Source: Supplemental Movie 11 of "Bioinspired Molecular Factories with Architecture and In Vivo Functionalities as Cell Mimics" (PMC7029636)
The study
The authors make micrometre-sized artificial cell mimics from giant plasma membrane vesicles, which bud from cultured human HepG2 liver carcinoma cells and carry the donor cell's membrane and cytosol. They add synthetic molecules or nanocompartments to these vesicles and examine them in vitro and in living zebrafish embryos.

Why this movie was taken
It is part of the in vivo tests. Vesicles were injected into zebrafish embryos and imaged by confocal microscopy; the caption places them in the embryo's circulation. Green is Chol-PEG5000-FITC, a fluorescent cholesterol-PEG polymer anchored in the vesicle membrane. The vesicles were also loaded with a far-red dye, CellTracker Deep Red (CTDR), as a marker of the inner cavity, but the caption lists only the green signal for this movie. The grey image appears to be transmitted light showing embryo tissue. Single panel. Scale bar 15 µm. Embryo age, time after injection, frame interval and fish line are not stated for this movie.

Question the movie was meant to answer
What do the injected vesicles look like in the living embryo, and what happens to their position and shape over time?

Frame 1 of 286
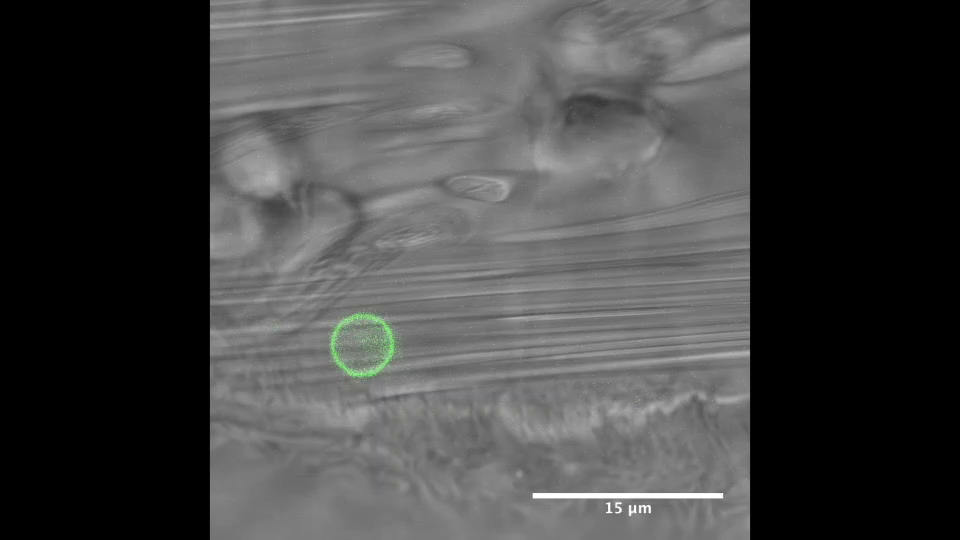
The system is a synthetic cell inside a living host. A giant plasma membrane vesicle has no nucleus, and it probably lacks an organised actin cortex, as is typical of these blebs. It is a HepG2 membrane enclosing donor cytosol, so tension and the osmotic balance across the bilayer set its shape. Cholesterol anchors Chol-PEG5000-FITC in that bilayer, so the polymer reports the membrane outline. In the embryo, the vesicle can be pushed by plasma flow, squeezed by vessel walls and blood cells, held by adhesion to endothelium, or taken up by macrophages or scavenger endothelial cells. The movie tests whether it stays intact and whether it moves or deforms.

At this point one vesicle, about 5 µm across and so smaller than a zebrafish red cell (about 10 by 7 µm; PMC10721208), is intact and nearly spherical. The polymer forms a continuous, fairly even rim, with only sparse signal inside, so it remains mostly at the membrane. The round outline shows no strong shear or compression, and no host cell is visibly engulfing it. Long parallel streaks run across and beside the vesicle, and textured spindle- and oval-shaped profiles lie among them near larger rounded cells. The profiles look like nucleated red cells, so the streaks are probably moving blood drawn out by the scan; fixed fibres cannot be excluded from one image. No vessel wall is clearly resolved, and one frame cannot show whether the vesicle is drifting or held.

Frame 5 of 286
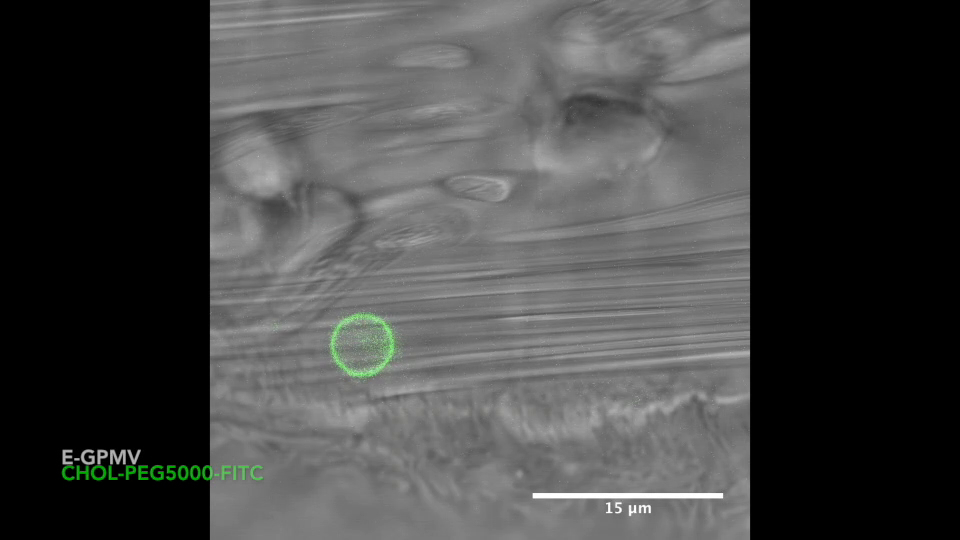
The vesicle cannot be said to have stayed still yet, because the opening image is simply being held: the vesicle, its rim of Chol-PEG5000-FITC and every streak and cell around it are the same as in the first frame. The only addition is a label, which identifies the object as an E-GPMV (probably an "equipped" or engineered GPMV) and the rim as the polymer.

This interval therefore carries no evidence for or against adhesion or wedging in a vessel. Whether blood flow can move or deform the vesicle remains open.

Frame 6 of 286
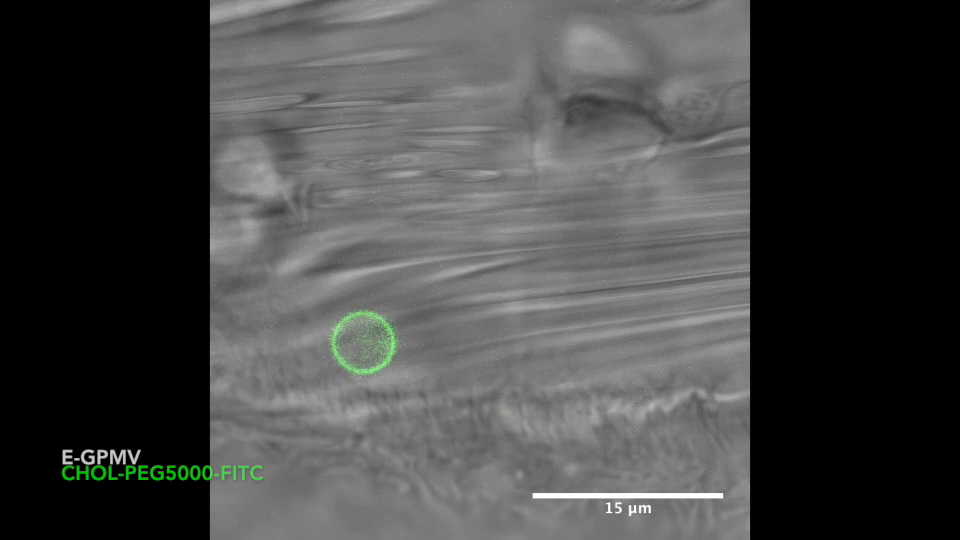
The vesicle appears to be held in place while blood streams past it. The long streaks and oval profiles around it have rearranged completely, while the rounded cells bordering this zone and the tissue edge below have largely kept their positions. The streaks are therefore most likely red cells and plasma in motion, drawn out by the scan. This supports the caption's placement in the circulation.

A freely carried vesicle should have been swept away like the red cells, yet this one shifted by only about 0.2 µm. It is probably tethered to endothelium above or below the focal plane, since a gap separates it from the visible tissue edge; a position just outside the main stream is also possible. The polymer rim remains closed and round, so membrane tension resists whatever shear reaches it, and nothing is visibly engulfing it.

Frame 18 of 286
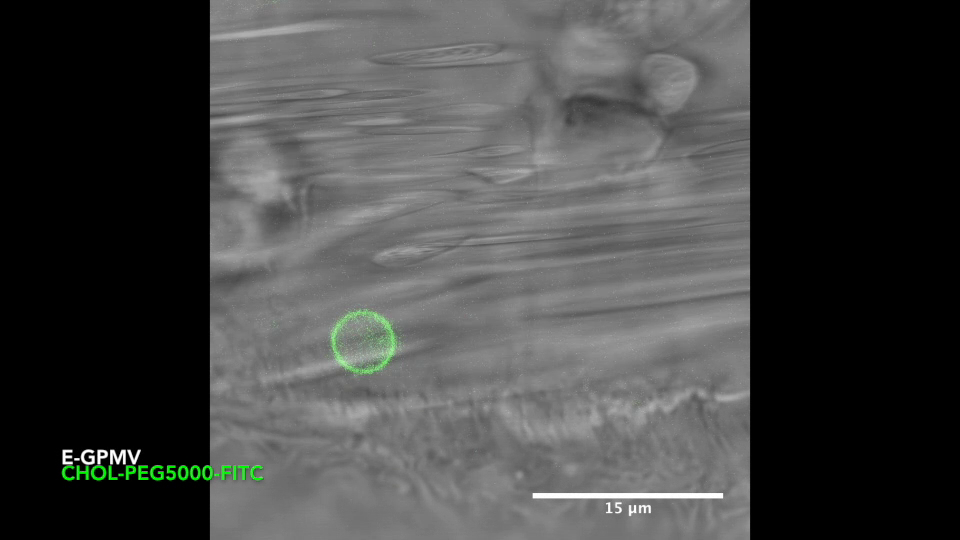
The vesicle stays anchored while the blood around it is replaced again, which strengthens the case for tethering. Images repeat for several movie frames, so this interval holds only two new moments of flow. In each, a different set of streaks and spindle profiles surrounds the vesicle, yet its centre shifts only a fraction of a micrometre and the polymer rim stays closed and circular. Some spindles show internal texture and are probably nucleated red cells distorted by the scan.

A streak now crosses the vesicle's lower half and extends beyond both sides, so blood probably passes above or below it, as expected if it is stuck to one wall rather than plugging the lumen. Meanwhile, a large rounded profile came and went beside the left-hand stationary cells, and another now sits by the upper cluster. Their smooth, less drawn-out outlines suggest blood cells slowed near these obstacles. No cell is visibly engulfing the vesicle.

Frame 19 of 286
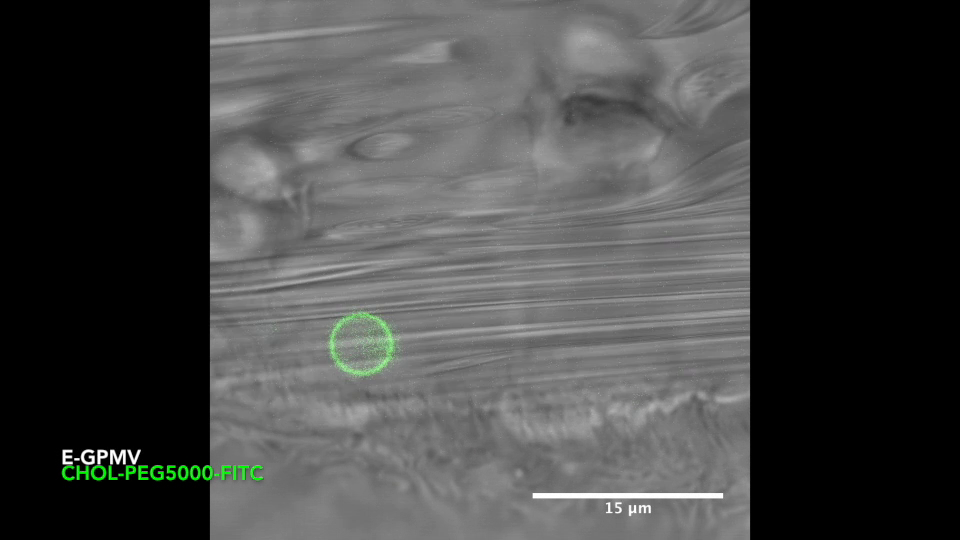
The vesicle holds its shape while the blood beside it returns to a faster phase. The spindle-shaped profiles have given way to thin, nearly parallel streaks throughout the lane containing the vesicle, as in the opening image. Cells passing faster than the scan can draw them would produce this, perhaps during a heartbeat pulse, although the heartbeat itself is not recorded here. Higher up, between the stationary clusters, blood cells still appear as broader ovals, so flow there was slower or was scanned at a different phase. On the far side of the upper cluster, the rounded blood cell has been replaced by a distorted profile, and nearby streaks curve as if flow bends around the obstacle.

Streaks now run above, below and across the vesicle, weakening my earlier suggestion that it lies outside the main stream, though its depth is unresolved. It has moved about 0.2 µm, toward the tissue edge and the left cluster's side, back close to where it lay in the opening streaked image. It may therefore shift with the pulse and return, as a tethered object would. The polymer rim remains circular, consistent with firm attachment and a tense membrane.

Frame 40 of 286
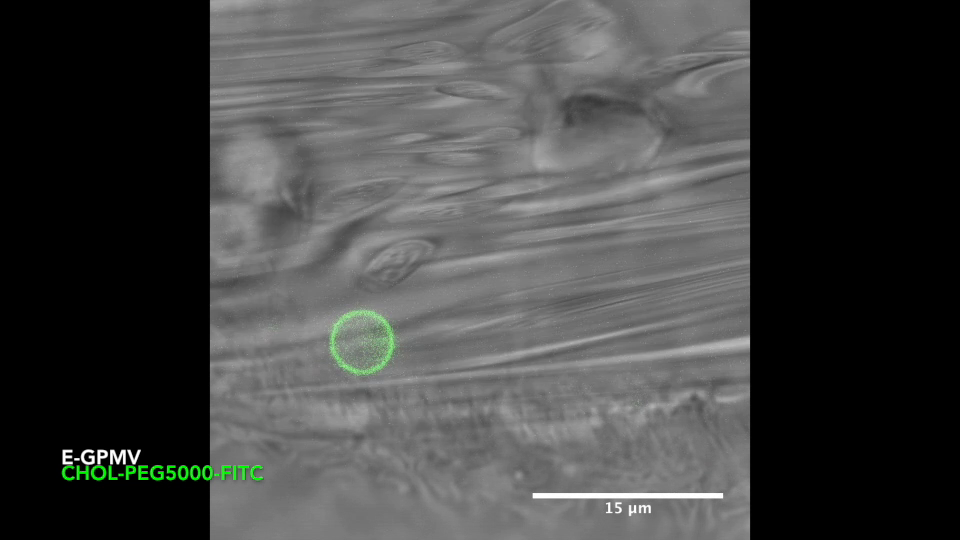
The flow past the anchored vesicle is probably pulsatile. Over this interval the blood in its lane switches repeatedly between two states: thin, dense, nearly parallel streaks, and broader, slanted bands with recognisable cells among them. The current frame is in the second state, and a textured oval cell, probably a nucleated red cell moving slowly enough to be drawn with little distortion, lies just above the vesicle. Recurrence strengthens the heartbeat explanation I offered for the streaks, although without a frame interval the alternation could also reflect how the scan samples each pulse.

The vesicle responds to these swings without drifting downstream. Its centre steps about 0.2 µm back and forth from image to image: it lies nearer the tissue edge when its lane is streaked and returns when the lane shows broad bands. Movement tied to the flow state is probably mechanical, from pulsation of the wall or slight give in the attachment. A bright profile briefly overlapped the top of the vesicle and then left, so it was probably a passing blood cell and not an engulfing one. The polymer rim is still round and closed, so these changes in flow have caused no lasting deformation.

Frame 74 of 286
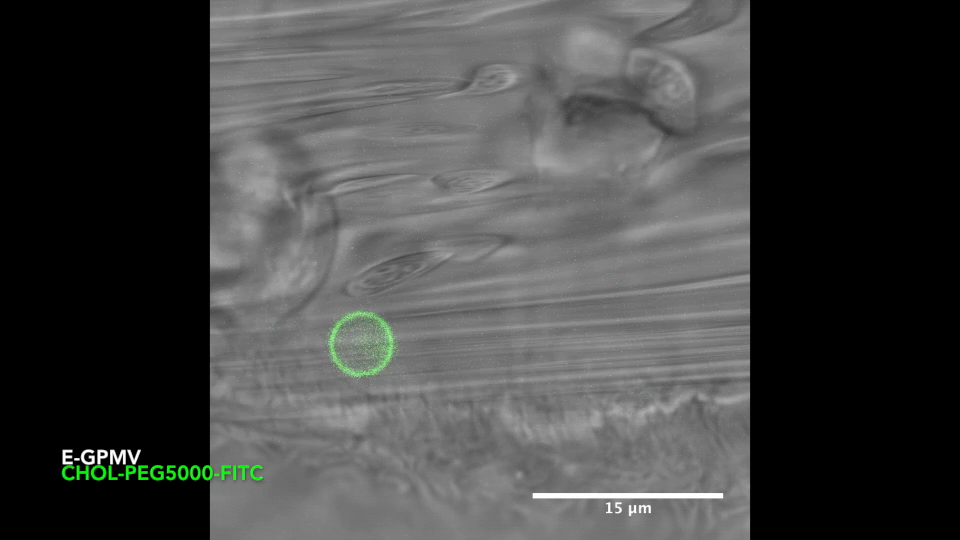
The vesicle remains anchored while blood cells, and probably other polymer-labelled material, are carried past it. A thin, short streak of Chol-PEG5000-FITC signal appeared once in the upper blood lane, aligned with the flow, and was then gone. It was probably a labelled vesicle or fragment moving too fast to be drawn as a ring. If so, it makes a useful comparison: labelled material can travel with the blood, so this vesicle's stillness reflects local attachment.

The band of dense streaks changed height between images, sometimes above the vesicle and sometimes level with or below it. This fits a pulse caught at different points of a line-by-line scan better than a permanently fast lane. Textured, probably nucleated red cells also appear against the stationary clusters, and a large rounded one now lies beside the left cluster, suggesting brief slowing or collision there.

The vesicle's rim stays circular and its diameter is unchanged, with no visible shedding or engulfment.

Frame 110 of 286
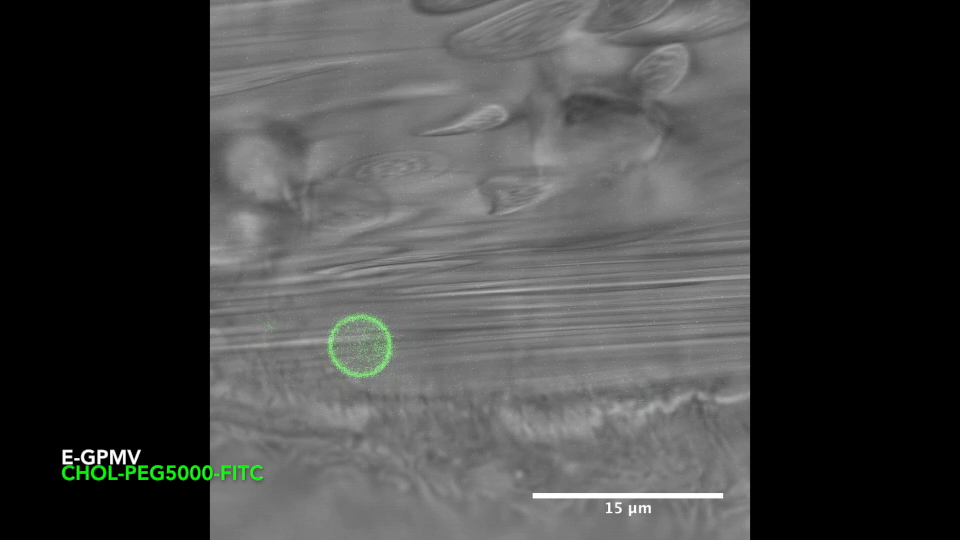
The vesicle stays attached through further swings in blood flow, and the wall beside it may hold a second, smaller piece of labelled material. A faint cluster of Chol-PEG5000-FITC signal, about 8 µm from the vesicle's centre on the side of the left cluster, recurs at nearly the same spot while the blood around it is replaced. It is probably a membrane fragment or small vesicle, or the out-of-focus edge of one, stuck to the wall. Uptake by an endothelial cell is also possible, but no cell boundary is resolved there.

The large rounded profile beside the left cluster left early in the interval, so it was a brief encounter and not lasting arrest. Textured, probably nucleated red cells likewise come and go around the upper cluster, whose core stays fixed. Blood cells therefore pass these obstacles while the vesicle does not move on. Its centre again swings about 0.2 µm back and forth with the flow state of its lane, shifted toward the tissue edge now that streaks fill the lane, and shows no escape downstream. Its polymer rim remains round and continuous, with no sustained dimming or visible engulfment.

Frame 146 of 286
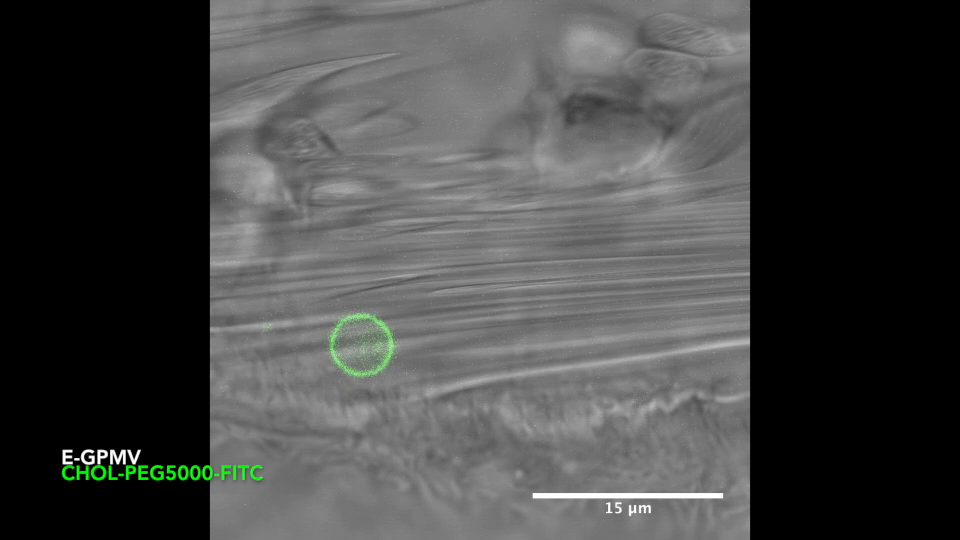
The vesicle remains tethered inside perfused lumen, with blood probably passing on both sides of it. In one fast phase a long bright streak ran through the gap between the vesicle and the tissue edge below, and now a similar streak emerges just beside that gap. The gap therefore probably carries flow, which supports my earlier inference that the anchor is on endothelium above or below the focal plane and not on this visible edge. In a slower phase, a textured, probably nucleated red cell appeared just beside the vesicle and another distorted profile overlapped its top. Both were soon gone, and the vesicle was neither dislodged nor lastingly dented.

The sparse Chol-PEG5000-FITC signal inside the rim stays about twice as dense in the half away from the left cluster. If this marks a real feature, its fixed position suggests that the vesicle is not rolling, as expected with a stable contact. The small labelled cluster nearby also persists, so it too is probably wall-bound. The rim remains round and closed, with no visible engulfment.

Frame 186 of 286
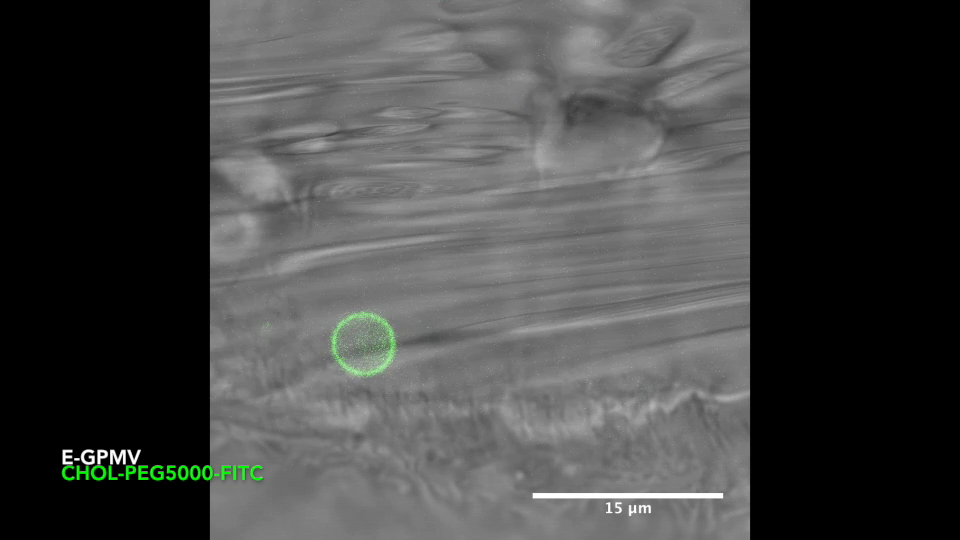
The vesicle keeps its attachment and shape while blood cells continue to pass, with no sign that the bond is weakening. Its centre still swings by about 0.2 µm between flow phases and returns each time, and its polymer rim is still a closed circle of unchanged diameter. A dark streak now meets the vesicle's edge and seems to continue across its lower half, so it is more likely a blood cell passing above or below than a tether or membrane tail.

The textured, probably nucleated red cell beside the left cluster left early on. Another appeared there later and was also soon gone, so contacts at this obstacle remain brief. The small labelled cluster persists nearby, as expected if it is wall-bound.

The polymer signal inside the rim is still about twice as dense in the half away from the left cluster, even though many sets of blood cells have passed. If this is a feature of the vesicle and not an optical effect, its fixed orientation argues against rolling. No host cell is visibly engulfing it.

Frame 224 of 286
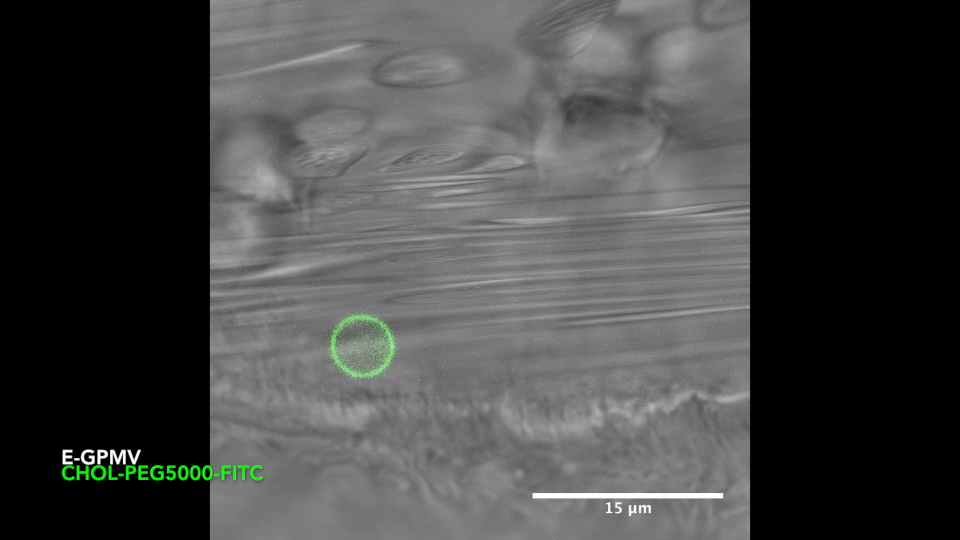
The vesicle stays anchored through repeated pulses, and the blood around it now gives a clearer picture of the flow. When the vesicle's lane fills with thin streaks, as now, blood cells between the stationary clusters appear as broad ovals, some textured and probably nucleated red cells. When that upper region is streaked, the vesicle's lane shows slower, broader profiles. This opposite pattern recurs, so a line-by-line scan is probably catching different phases of one heartbeat at different heights. Two lanes with truly alternating speeds seem less likely in connected lumen.

A blood cell briefly lay against the vesicle's upper edge, and a large textured one later passed just above. One image before the present one, a folded, elongated profile hung from the left cluster toward the small labelled patch, with another large textured cell between it and the vesicle. Both have already gone, so they were probably blood cells bent or delayed at the obstacle, not phagocytes, and none carried the vesicle away. Its centre still swings about 0.2 µm with the pulse. The polymer rim is still round and closed, so the membrane shows no lasting deformation or visible engulfment.

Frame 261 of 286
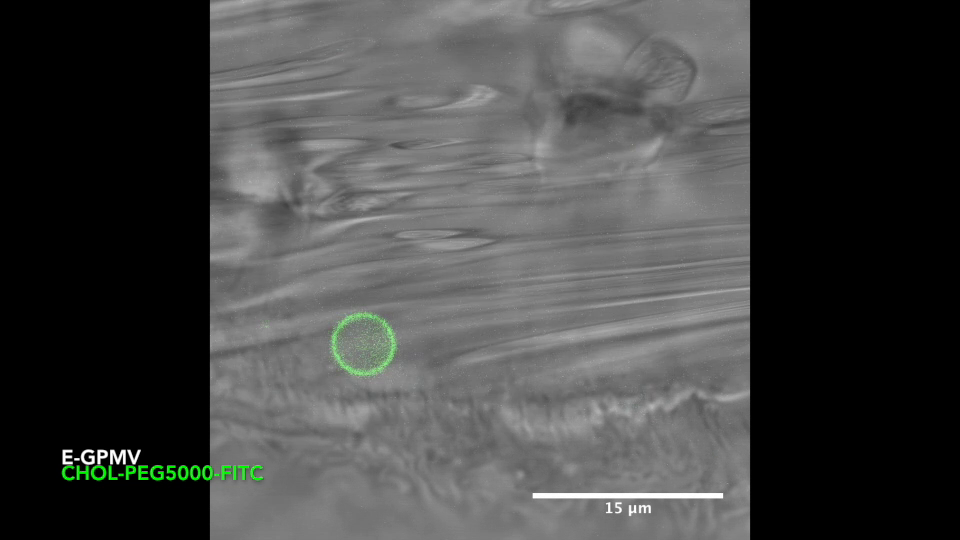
The vesicle is still attached, and heartbeat-driven flow remains the best explanation for the changing blood around it. Slower, recognisable blood cells at one point occupied a middle band, with fast streaks above them and in the vesicle's lane below. At other times that slow band lay elsewhere. A fast-slow-fast sequence within one image suggests that a single scan spans much of a pulse, or more than one, so streak height probably records timing more than separate lanes of different speed.

Blood cells also meet the upper stationary cluster: pointed and folded profiles appeared on its near flank, and an angular, textured cell now lies against its far side. Collision may be bending these probably nucleated red cells, though scan distortion could add to their shape.

By contrast, the vesicle's polymer rim stays round and closed, and its centre remains within about 0.2 µm. The small labelled cluster is again visible at its usual place, consistent with wall binding. No engulfment is visible.

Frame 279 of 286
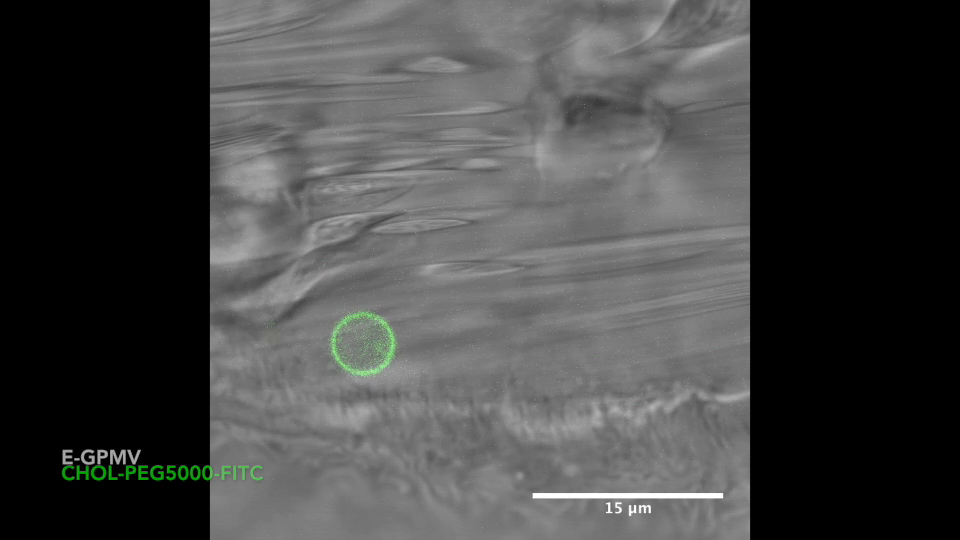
The vesicle remains attached to the end of this interval, while pulsatile flow continues around it. Its lane is twice filled with thin streaks that cross its outline, and each time slower, broader profiles follow. Blood between the stationary clusters shows the opposite pattern. This near-regular switching fits a heartbeat sampled at changing phases by successive scans.

The angular cell against the upper cluster soon left, and differently shaped cells took its place, so that contact was also brief. A folded, elongated profile now stretches from the left cluster toward the small labelled patch. It was absent one image earlier, and a similar one appeared and vanished before, so it is more likely a blood cell bent by collision or distorted by the scan than a phagocyte reaching for the vesicle, which it does not touch.

The vesicle's centre moves about 0.2 µm toward the tissue edge in each streaked phase and back in each slower one, so the attachment holds while yielding slightly or riding a pulsing wall. Its polymer rim is round and closed. Membrane integrity is therefore supported, but retention of the inner cargo cannot be judged without the CTDR signal.

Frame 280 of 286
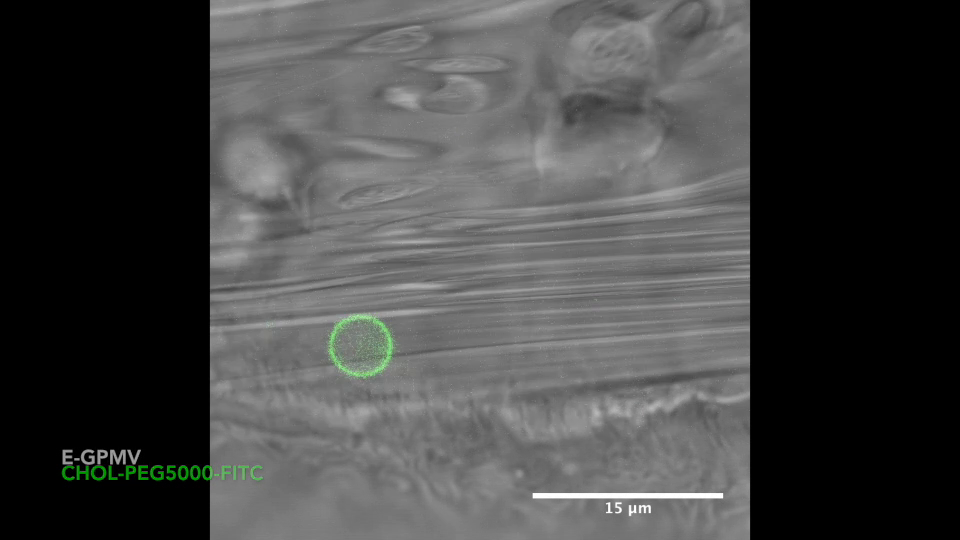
The vesicle stays tethered as its lane returns to the fast, streaked phase of flow, with parallel streaks now running above it, across it and below it. Between the stationary clusters the blood is instead drawn as separate cells, several with the internal texture of probable nucleated red cells. This is again the opposite pattern expected if one scan samples different phases of a heartbeat.

The folded profile that stretched toward the labelled patch is gone one image later. That rapid loss supports a passing blood cell, bent or scan-distorted, over a phagocyte spreading along the wall. A large rounded, textured cell now lies against the far side of the upper cluster, and a comma-shaped one sits between the clusters; whether either has slowed cannot be told from one image.

The vesicle's centre has moved roughly 0.25 µm toward the tissue edge, the same step it took in earlier streaked phases. The tissue below also shifts by about 0.1 µm between these images, so the embryo's tissue pulsates too and the vesicle probably moves partly with it. The polymer rim remains closed and nearly round.

